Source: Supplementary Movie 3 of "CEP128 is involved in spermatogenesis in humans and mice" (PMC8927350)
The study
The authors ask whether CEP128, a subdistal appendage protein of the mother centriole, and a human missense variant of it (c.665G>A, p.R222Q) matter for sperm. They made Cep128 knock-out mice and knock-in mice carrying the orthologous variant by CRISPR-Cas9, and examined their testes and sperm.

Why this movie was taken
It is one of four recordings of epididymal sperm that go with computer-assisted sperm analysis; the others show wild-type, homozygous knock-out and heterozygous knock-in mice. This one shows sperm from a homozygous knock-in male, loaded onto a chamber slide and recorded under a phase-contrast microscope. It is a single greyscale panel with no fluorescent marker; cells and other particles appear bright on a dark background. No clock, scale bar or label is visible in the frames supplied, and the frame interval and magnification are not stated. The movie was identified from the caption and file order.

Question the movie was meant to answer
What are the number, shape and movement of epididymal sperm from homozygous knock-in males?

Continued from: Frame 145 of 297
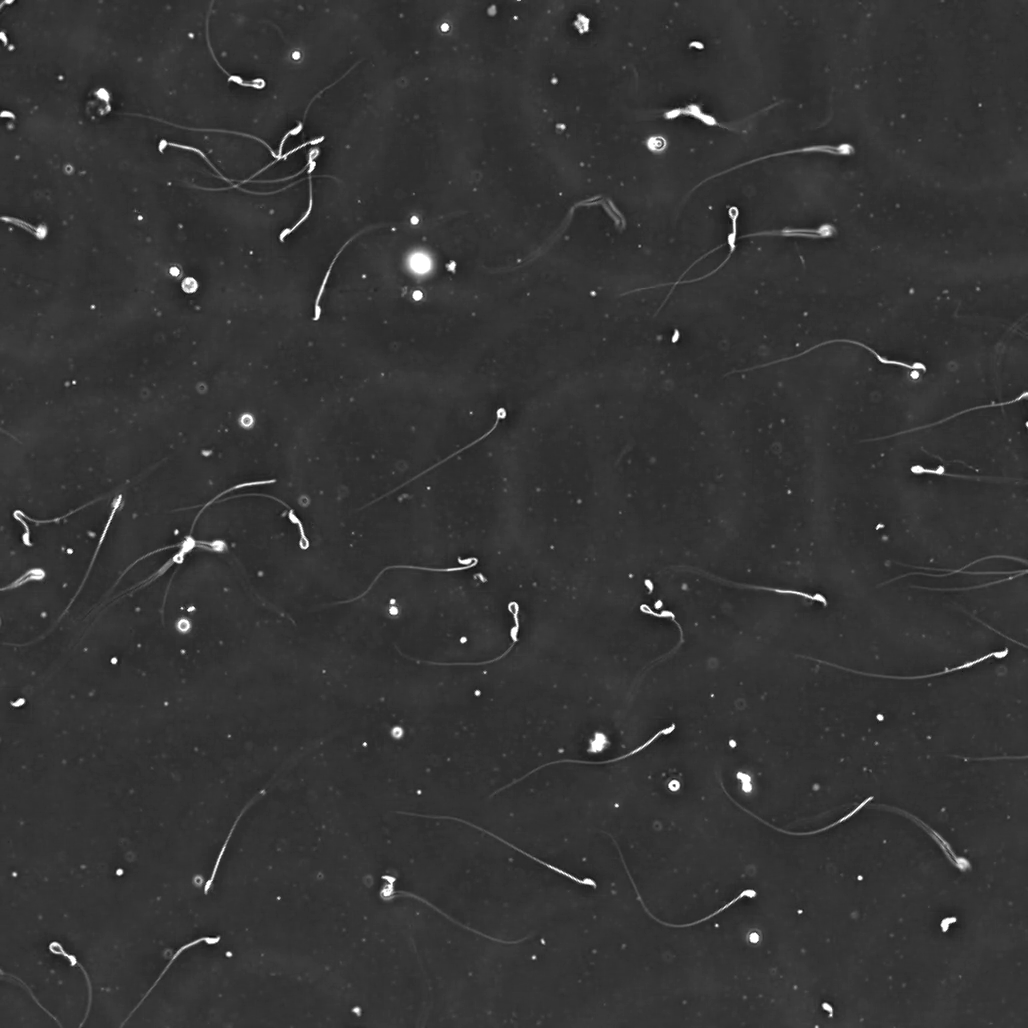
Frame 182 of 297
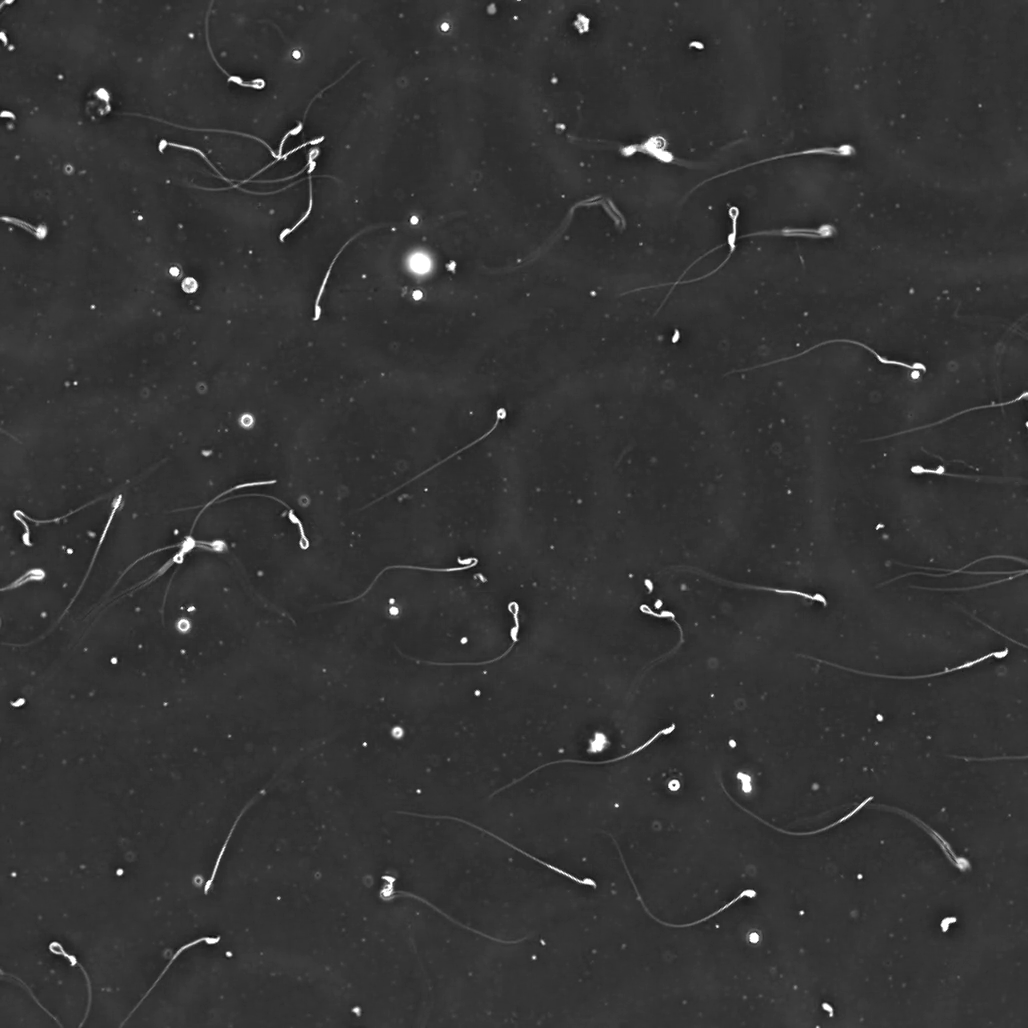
The two joined sperm keep beating from opposite ends and gain about one front length, obliquely and toward the leading side, so the trailing flagellum probably pushes harder. The leading flagellum goes from curved to nearly straight and by the end reaches a neighbouring particle, while the trailing one keeps swinging. A single folded sperm would have only one tail, though a sperm with a duplicated flagellum is not excluded. Opposed flagella would partly cancel each other's thrust, so the poor progress need not come from weak axonemes alone.

The pair moves across the round body, which is neither pushed nor dragged, so the two are probably at different depths or the round body is stuck to the glass. Late in the interval the trailing flagellum sweeps over the tail of an extended sperm, whose head then shifts very slightly. That shift is passive, because the cell was still until it was touched.

The other sperm show no beat and their hairpins stay closed.

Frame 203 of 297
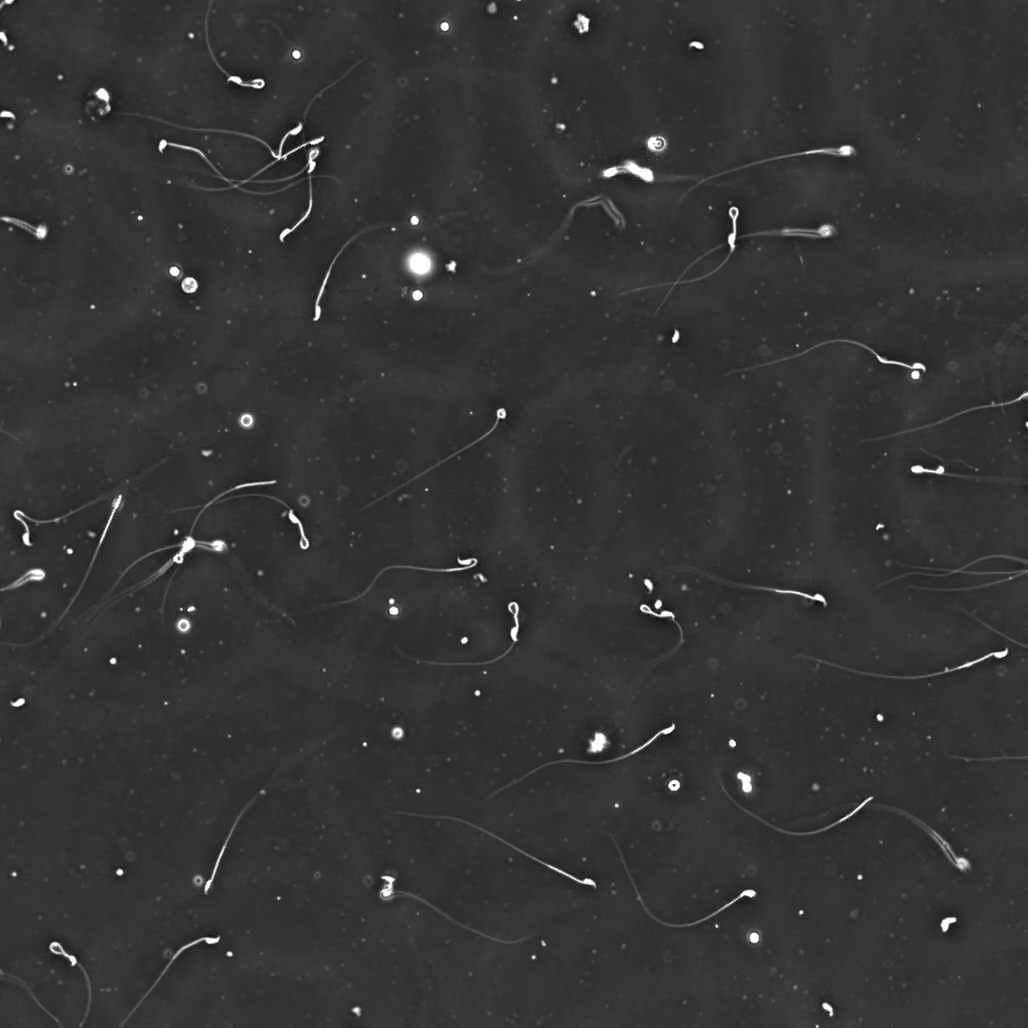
The joined pair keeps beating through about four cycles, but its two flagella produce more turning and sideslip than progress. The front moves by about half its length, as far sideways as along its axis, mostly in the later part of the interval. It comes clear of the round body, which has not moved, so the two had only overlapped in projection and the round body was not a load.

The leading flagellum goes from nearly straight to a strong arc and then out to the other side of the front, while the trailing tail dips and levels. A passive filament dragged by such small movements would not curl this much, so both axonemes probably generate bends. The whole front is only slightly longer than one head plus one midpiece of an extended neighbour, and around frame 200 its leading arm separates into two strands. Two extended sperm joined at their heads would be much longer, so the partners are probably folded like the hairpins here, each dragging a doubled, stiff midpiece behind a beating principal piece.

The bent flagellum the pair approaches and the other sperm show no beat of their own.

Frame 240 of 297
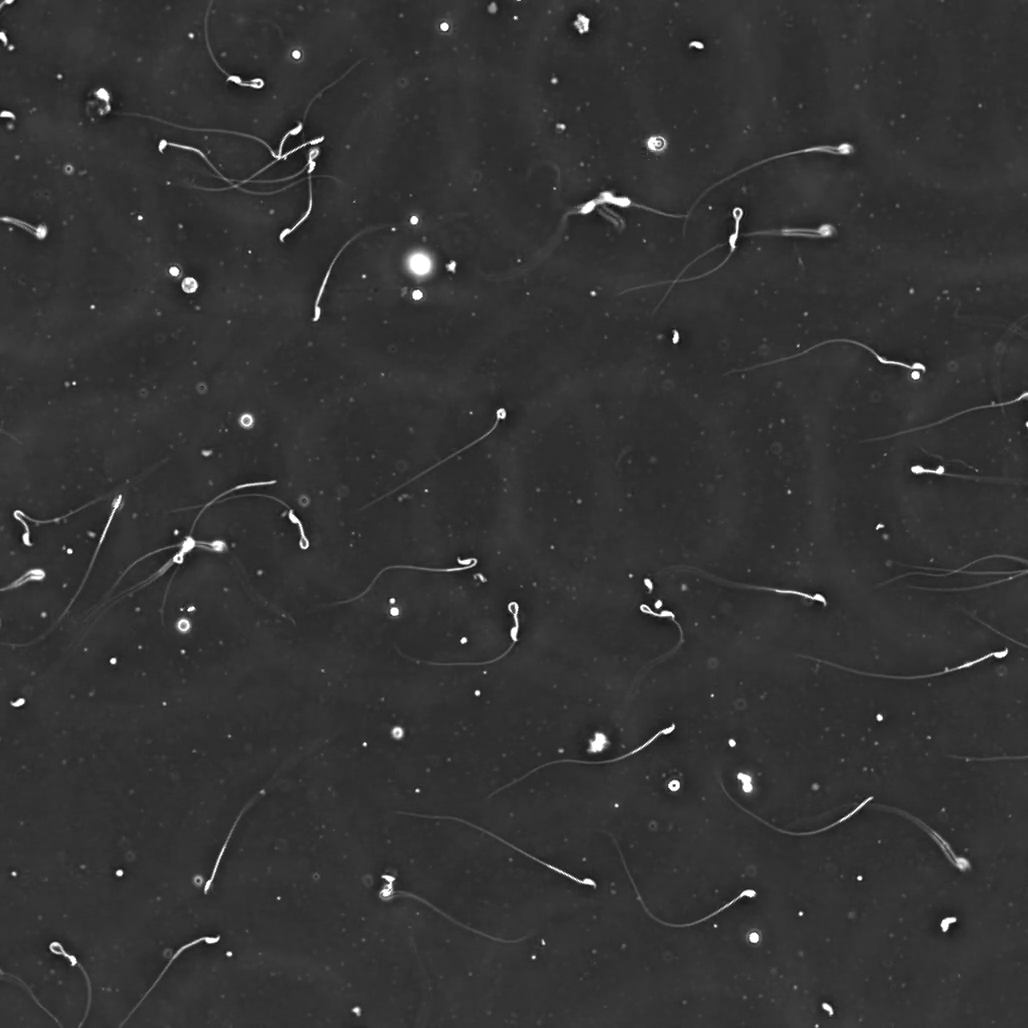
The joined pair beats through about seven cycles, sideslips early and then creeps toward its leading end, gaining roughly three-quarters of a front length in all. It ends overlying a bent flagellum that keeps its place and shape, so the two probably lie at different depths. That flagellum is kinked, and its double outline probably comes from defocus and need not mean a hairpin; no head is resolved on it. The leading flagellum curls into an arc or hook again and again, which fits continued active bending.

The trailing flagellum is now striking neighbours. The tail of the extended sperm it crosses is pushed from a slant to hang more steeply, while that cell's head hardly moves. A hairpin farther along, motionless for most of the movie, begins to rock faintly as the beating tip reaches it and is knocked over by a larger tilt at the end. It moves only when the pair's flagellum is there, so the rocking is passive. An immotile flagellum can thus be bent or shaken from outside, which points to absent drive and not complete rigidity. Elsewhere the sperm remain still.

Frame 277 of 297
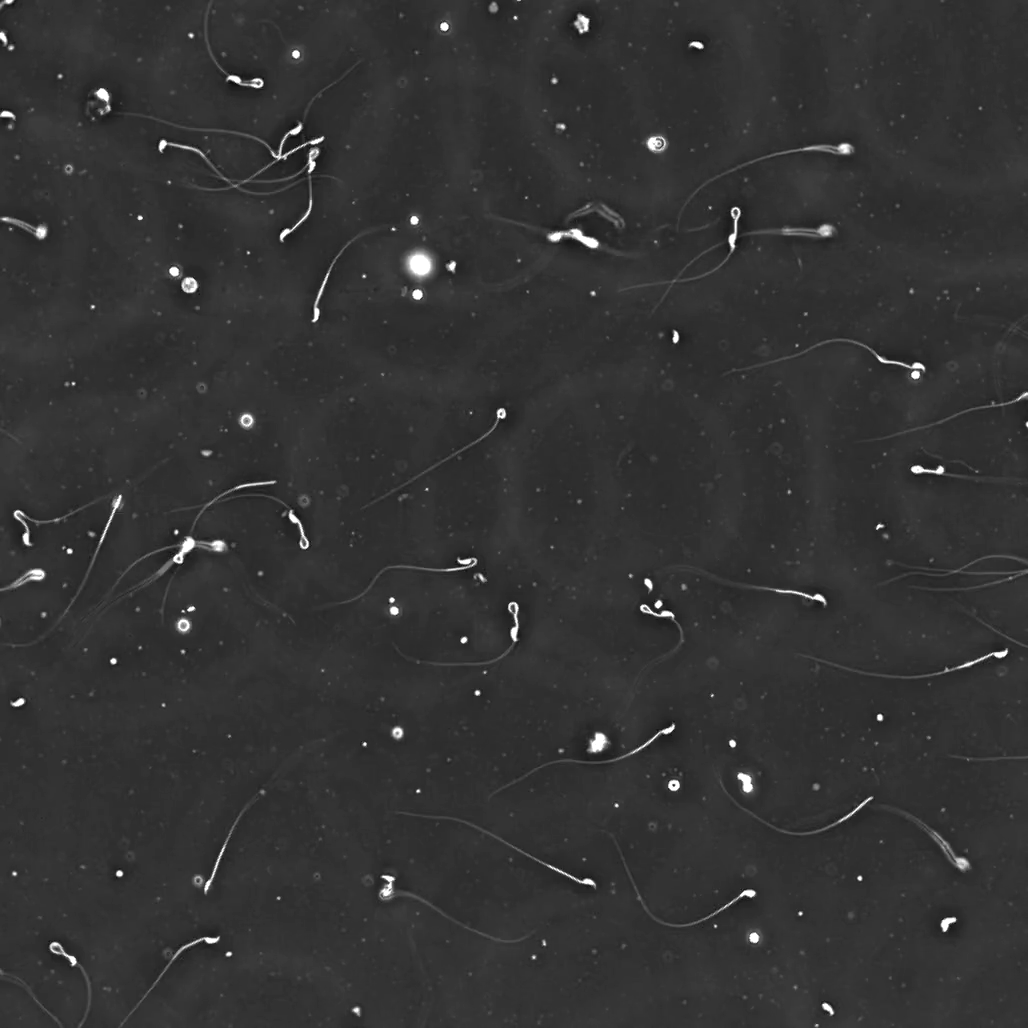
The joined pair keeps both flagella beating about every five or six frames and swims obliquely across the bent flagellum. It covers almost one front length, moving sideways about as much as toward its leading end, and the front rocks throughout. The leading flagellum forms a hook and straightens repeatedly, again fitting active bending and not passive drag. The trailing flagellum strikes the nearby hairpin once more early on, tilting it briefly; the hairpin falls back and keeps only a slight tilt, its loop still closed. By the end the trailing flagellum has swung clear of the extended neighbour's tail.

The bent flagellum stays put as the pair crosses it and re-emerges on the other side with the same kinks, so it is probably at another depth or fixed to the glass. The struck hairpin says more about stability: being knocked does not open it, so the fold is mechanically stable, whether it arose during development or by swelling.

No other sperm shows a beat of its own.

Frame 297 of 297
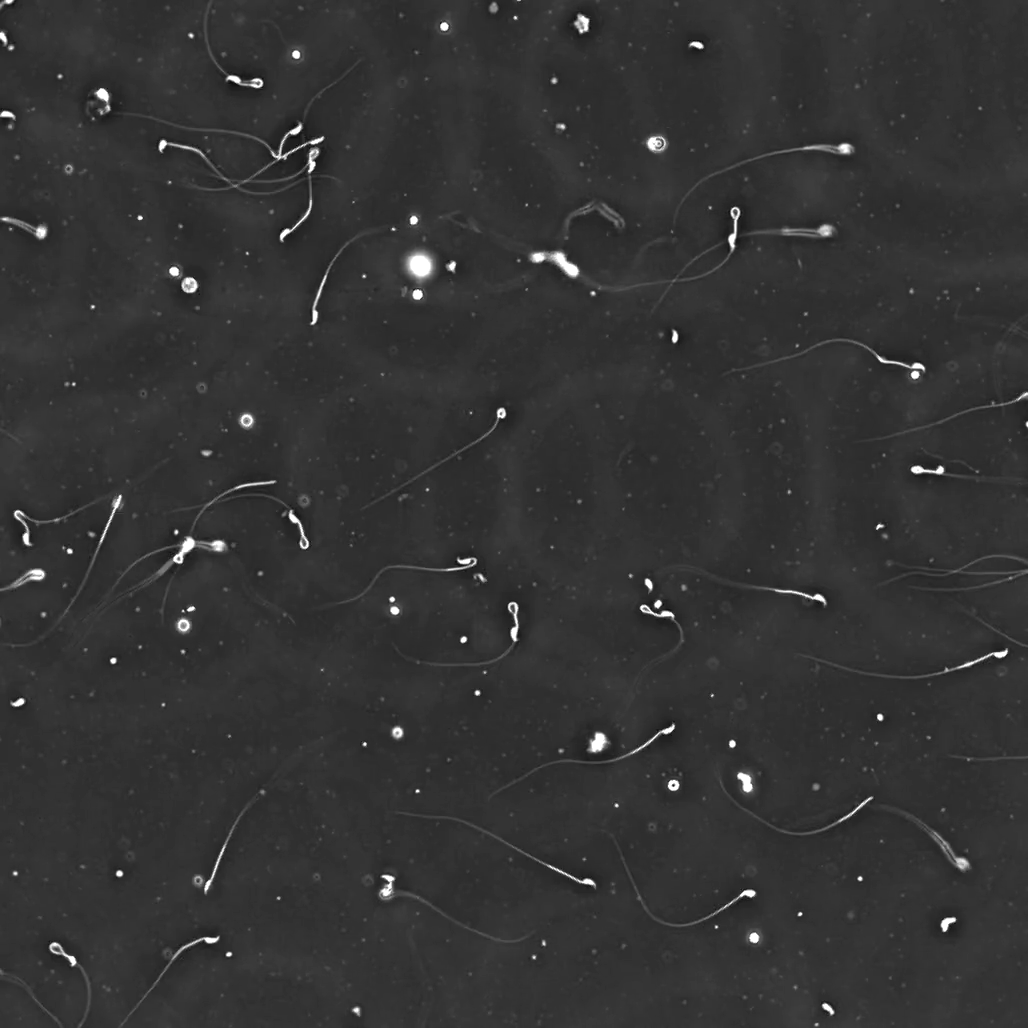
The joined pair keeps beating to the end of the movie, through three or four more cycles, but still sideslips. Its front ends about half a length away, displaced sideways at least as much as toward its leading end. The leading flagellum hooks and straightens more than once and is bent near its tip at the end. This repeated bending fits dynein-driven activity, while the front rocks and the trailing flagellum dips onto a neighbour's tail. The pair has now cleared the bent flagellum, which keeps its kinks. An extended sperm beside the large round body, creeping only very slowly before, shifts and turns a little faster as the leading flagellum comes near; it keeps its shape, so it is probably being moved by the fluid or by contact and is not beating.

No other sperm shows a beat, and the hairpins never open. In this field, the homozygous knock-in male's sperm therefore have long flagella but are often folded and almost all immotile. The pair suggests that the variant need not abolish bending in every axoneme. Whether the defect arose during flagellar assembly, and whether sperm number is reduced, needs ultrastructure and counts.

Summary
A mouse sperm swims when dynein slides the axoneme's microtubule doublets and bending waves travel along the flagellum. In this field from a homozygous *Cep128* knock-in male, almost no sperm does this. From frame 1 to frame 297, dozens of long-tailed sperm, both extended and hairpin-folded, show no beat of their own, and no fold opens. The exception swims in from about frame 14. It is a kinked body with a beating flagellum at each end, most likely two joined sperm, and it rocks with a cycle of about five or six frames to the end of the movie. Its flagella probably work against each other, so it sideslips and gains only about one front length every 30–40 frames. It passes the round body by frame 203, crosses an out-of-focus bent flagellum around frames 220–277 and clears it by frame 297. The cells it touches move only passively: a hairpin rocks when the pair's tail reaches it and is knocked aside at frames 240 and 246. The frame interval is unknown, so real times and speeds cannot be given.

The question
The movie answers this partly. Movement is clearest: nearly all sperm are immotile, and the one moving body progresses poorly. In the companion recordings most wild-type and heterozygous knock-in sperm beat vigorously, with about two thirds of the sperm-covered area flickering as flagella move, against about 3% here and 7% in the knock-out. The stillness is therefore not a property of the recording set-up and resembles the knock-out. Shape is partly answered. About ten sperm are hairpins with a loop near the midpiece–principal piece junction, beside extended sperm, probable detached heads and a few headless flagella, all visible in frame 1. Some wild-type sperm are also bent, however, phase contrast cannot show axonemal structure, and swelling can fold sperm. Number is not answered: sperm are present, but fields without a known dilution or volume give no count. One field per genotype cannot exclude cell death during preparation.

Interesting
First, the hairpins turn at a similar place, near the end of the midpiece. This could mean a weak midpiece–principal piece junction, or swelling around a retained droplet. In other mice, a disorganised annulus goes with hairpins at this junction, and dilute medium induces them in normal sperm [PMC5095606]. The folds are clear, but their cause is uncertain. Releasing sperm into media of graded osmolarity, comparing caput with cauda, and electron microscopy of the annulus would test this.

Second, the only motile body is probably two joined sperm, each folded, because its front is scarcely longer than one head plus midpiece. In *Odf4* knock-out mice, hairpin sperm have an immotile midpiece but a motile principal piece and swim backward [PMC9941515], so a fold need not silence the rest of the flagellum. The pair could have agglutinated after release or separated incompletely as spermatids. I am fairly sure of two flagella, moderately sure of two cells, and unsure of their origin. High-speed imaging with DNA and membrane stains would count nuclei and show any shared cytoplasm.

Third, immotile sperm near the pair were bent or rocked passively (from about frame 174, most strongly at frames 240 and 246). These flagella may be pliable but lack drive. I am confident that the motion is passive, and have low to moderate confidence about the missing drive. Viability staining, ATP measurement and reactivation of demembranated sperm with ATP would separate death, energy shortage and axonemal failure.

